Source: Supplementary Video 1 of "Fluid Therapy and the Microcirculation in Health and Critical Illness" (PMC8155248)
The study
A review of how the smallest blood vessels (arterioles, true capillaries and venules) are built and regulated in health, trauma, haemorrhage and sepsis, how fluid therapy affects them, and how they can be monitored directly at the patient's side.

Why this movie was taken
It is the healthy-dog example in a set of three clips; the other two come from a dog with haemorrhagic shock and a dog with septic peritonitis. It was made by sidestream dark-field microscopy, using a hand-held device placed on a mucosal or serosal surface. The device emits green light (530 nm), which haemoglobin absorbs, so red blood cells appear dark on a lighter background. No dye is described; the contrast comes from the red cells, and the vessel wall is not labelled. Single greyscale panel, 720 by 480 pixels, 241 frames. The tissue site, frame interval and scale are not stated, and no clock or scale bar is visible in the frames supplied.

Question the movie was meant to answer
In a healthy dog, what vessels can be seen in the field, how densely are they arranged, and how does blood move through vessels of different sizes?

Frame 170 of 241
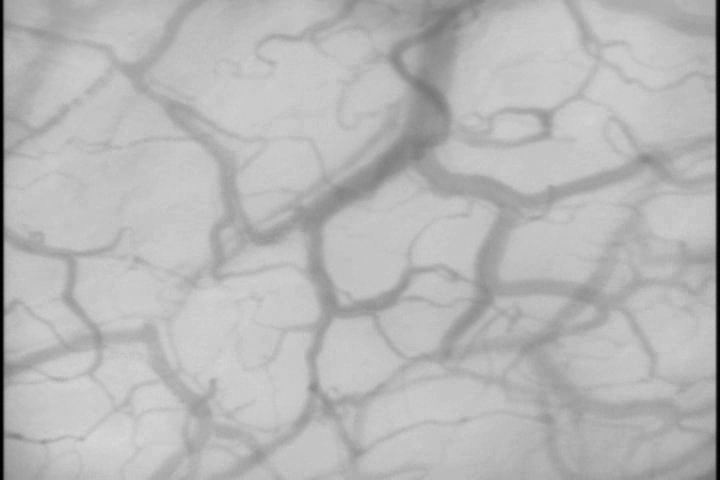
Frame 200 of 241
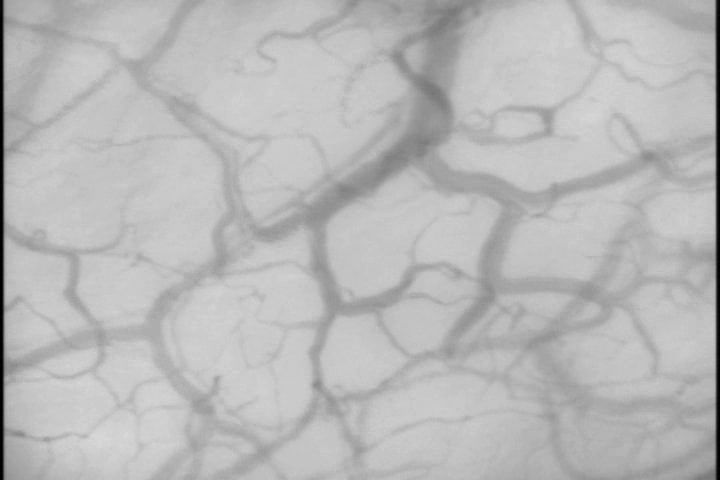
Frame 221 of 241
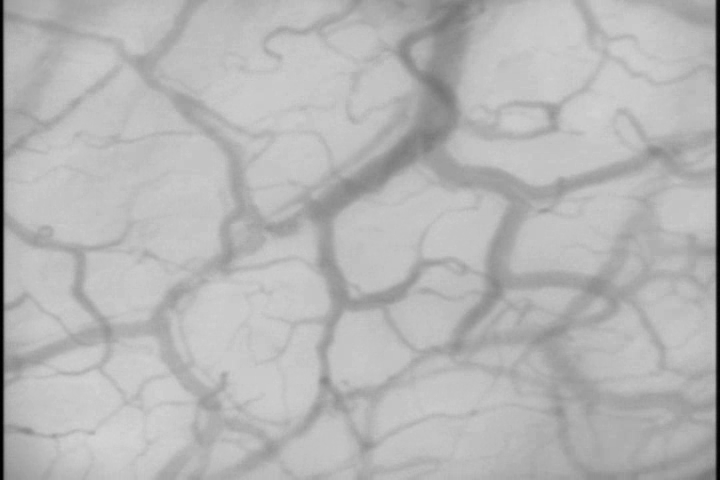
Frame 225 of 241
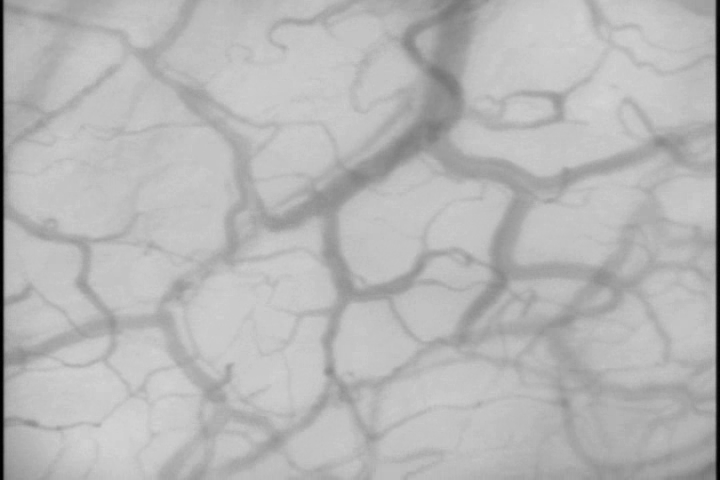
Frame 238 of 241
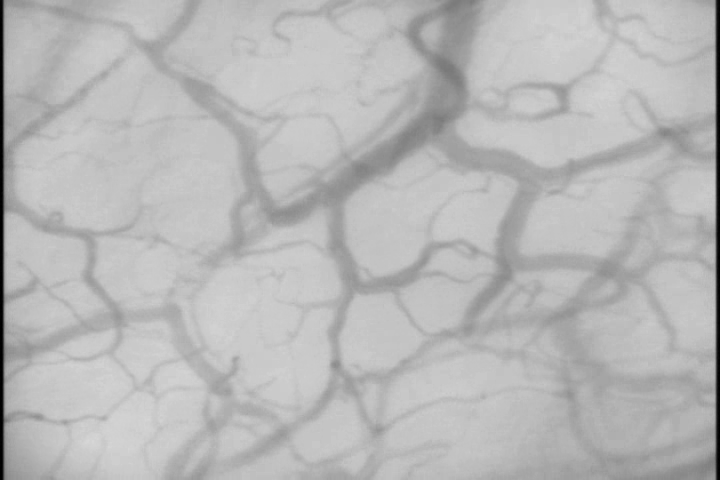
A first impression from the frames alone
Red cell skimming at a dividing venular junction leaves the elbow nearly empty beside a fully loaded trunk. Seen: between about frames 187 and 221 the elbow is thin, pale and clumped, yet the trunk is densely filled from the point where the left limb joins it. The elbow's cells slow to about 3 to 6 pixels per frame. When they speed up to about 14 at frames 221 to 225, a solid column advances from the junction within a few frames. Established: a slower daughter branch tends to draw less than its share of cells (PMC6941945). Inference: skimming is usually discussed for arteriolar and capillary forks because venules mostly converge. Here a drainage vessel divides, so an anastomosing venular plexus can skim too. Cell-poor blood has lower viscosity, which should ease flow back into the elbow, yet recovery came only with a tissue shift.

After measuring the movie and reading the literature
Slowed vessel fills with cell-poor blood
In one small vessel loop of a healthy dog, one arm grows paler and narrower when its flow is slow, and cell-poor gaps that begin at the fork drift along it while the vessel next to it stays dark; why the cells are missing could not be tested directly.

The decisive test, cell share against flow share, cannot be run: blood in limb and trunk is too fast to track. One test went against the idea: elbow density relative to the trunk does not follow elbow speed (rho 0.03). What follows concerns one elbow in one movie.

The paling is real but was overstated. In frames 187-221 the elbow loses about a fifth of its optical density, about a third at the deepest minima, and its column narrows, while the limb beside it barely changes. Focus is steady. Meanwhile streak speed drops from about 12.5 to 2.5 px/frame.

Cell-poor gaps mostly come from the fork. Of 11 density minima, 9 clearly travel from the junction; one is a tie and one (frame 220) is ambiguous. In 6 of 6 minima from frame 111 the loss is greater on the side facing the limb. A slow branch drawing the cell-poor layer along the limb wall would look like this. So might one-sided compression, since the wall is invisible. Shallower gaps also occur at high speed, so slowness deepens them but is not required.

Recovery did not need a tissue shift: gaps at 189 and 206 refilled without one. Only the sustained recovery at 221-224, when a dense column swept in from the junction, coincided with movement.

The first reader missed the link, a second feeder of the same long vessel. Over longer periods it tends to run faster when the elbow is slower (6 of 8 steps between windows; overall rho -0.58), and it reversed in 84-103 when the elbow was dense. Within frames before 84 and within 187-221, however, the two speeds rise and fall together (rho +0.51, +0.84). Competition is therefore plausible as a slow cause, not a steady frame-by-frame trade.

Density follows elbow speed after detrending better in the elbow (0.39-0.45) than in the limb (0.13-0.18), but the trunk shares some of it (0.29-0.34). In five well-tracked segments of the shock and sepsis clips density does not fall with slowness; none was a known dividing junction.

That the junction is venular is inference. The source passages and Figure 4 do not show this. Slow branches receiving few cells are well known, nearest PMC6941945. What is left is a time-resolved living example with an untested cause: a new case of a known kind, of modest interest.

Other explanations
1. Focus or illumination as sole cause (0.05). Against: contrast in elbow, limb and thin vessels is flat and gaps travel. For: slow OD drift shared with limb (2.95 to 2.73) and trunk.
2. One-sided compression of the lumen, released by the tissue shift (0.15-0.2). For: the column narrows on one side and the big recovery coincides with movement; wall invisible. Against: travelling gaps; two refilled without movement.
3. Aggregation or column contraction near stasis (0.1-0.15, may co-exist). For: clumping; lowest density at 2.5 px/frame. Against: gaps enter at the junction at 5-6 px/frame; five well-tracked slow segments in videos 2 and 3 do not thin when slow.
4. Clear blood from the link. It explains the far-end clearing at frames 105-110 and the pale far end later, but not upstream gaps that move away from the junction.
5. Cell content already varying upstream (0.15). For: trunk OD follows elbow speed, and dips recur even at high elbow speed. Against: limb OD varies only about 2-4% within windows.

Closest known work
Nearest: PMC6941945 (opened), in vitro microchannel network: the lower-flow branch gets disproportionately few cells, with exceptions when the parent profile is skewed. Same: slow daughter is cell-poor. Differs: 10 µm channels. Left as new: only a time-resolved living example, in one probably venular loop, and that setting is not proven.
PMC7571285 (opened): artificial network with valve-altered calibre; classical partitioning mostly kept. Differs: in vitro.
PMC6750893 (opened): mouse cortex simulation and in vivo data; phase separation as likely key source of haematocrit heterogeneity, at diverging capillary bifurcations.
PMC4605724 (opened): rat venular network flow by laser speckle; passages read report no skimming at a dividing venule.
PMC10385109 (opened): in vitro ladder network partitioning.
PMC5712576 (opening only): near-wall cells at arteriolar bifurcations in vivo.
Ten searches gave no direct report of skimming at a dividing venule; older intravital work was out of reach.

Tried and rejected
Phase-separation curve: not possible, no trackable lag in limb, trunk or long vessel. First link speeds were unstable (redone). Raw density-speed correlation of the elbow (0.62) demoted because limb (0.56-0.63) and trunk (0.69-0.70) correlate too. Elbow/trunk ratio: no relation (0.03). A steady, frame-by-frame trade between elbow and link: rejected, correlation is positive within frames before 84 and within 187-221. Clean travel of the frame-220 gap: not shown. Heartbeat period: spectral peaks disagree, 10-39 frames. 'Low viscosity should ease flow back': untestable without pressures. The first reader's refutation (pale starts at link end) holds only for frames 105-110 and the far end, not for the travelling gaps.

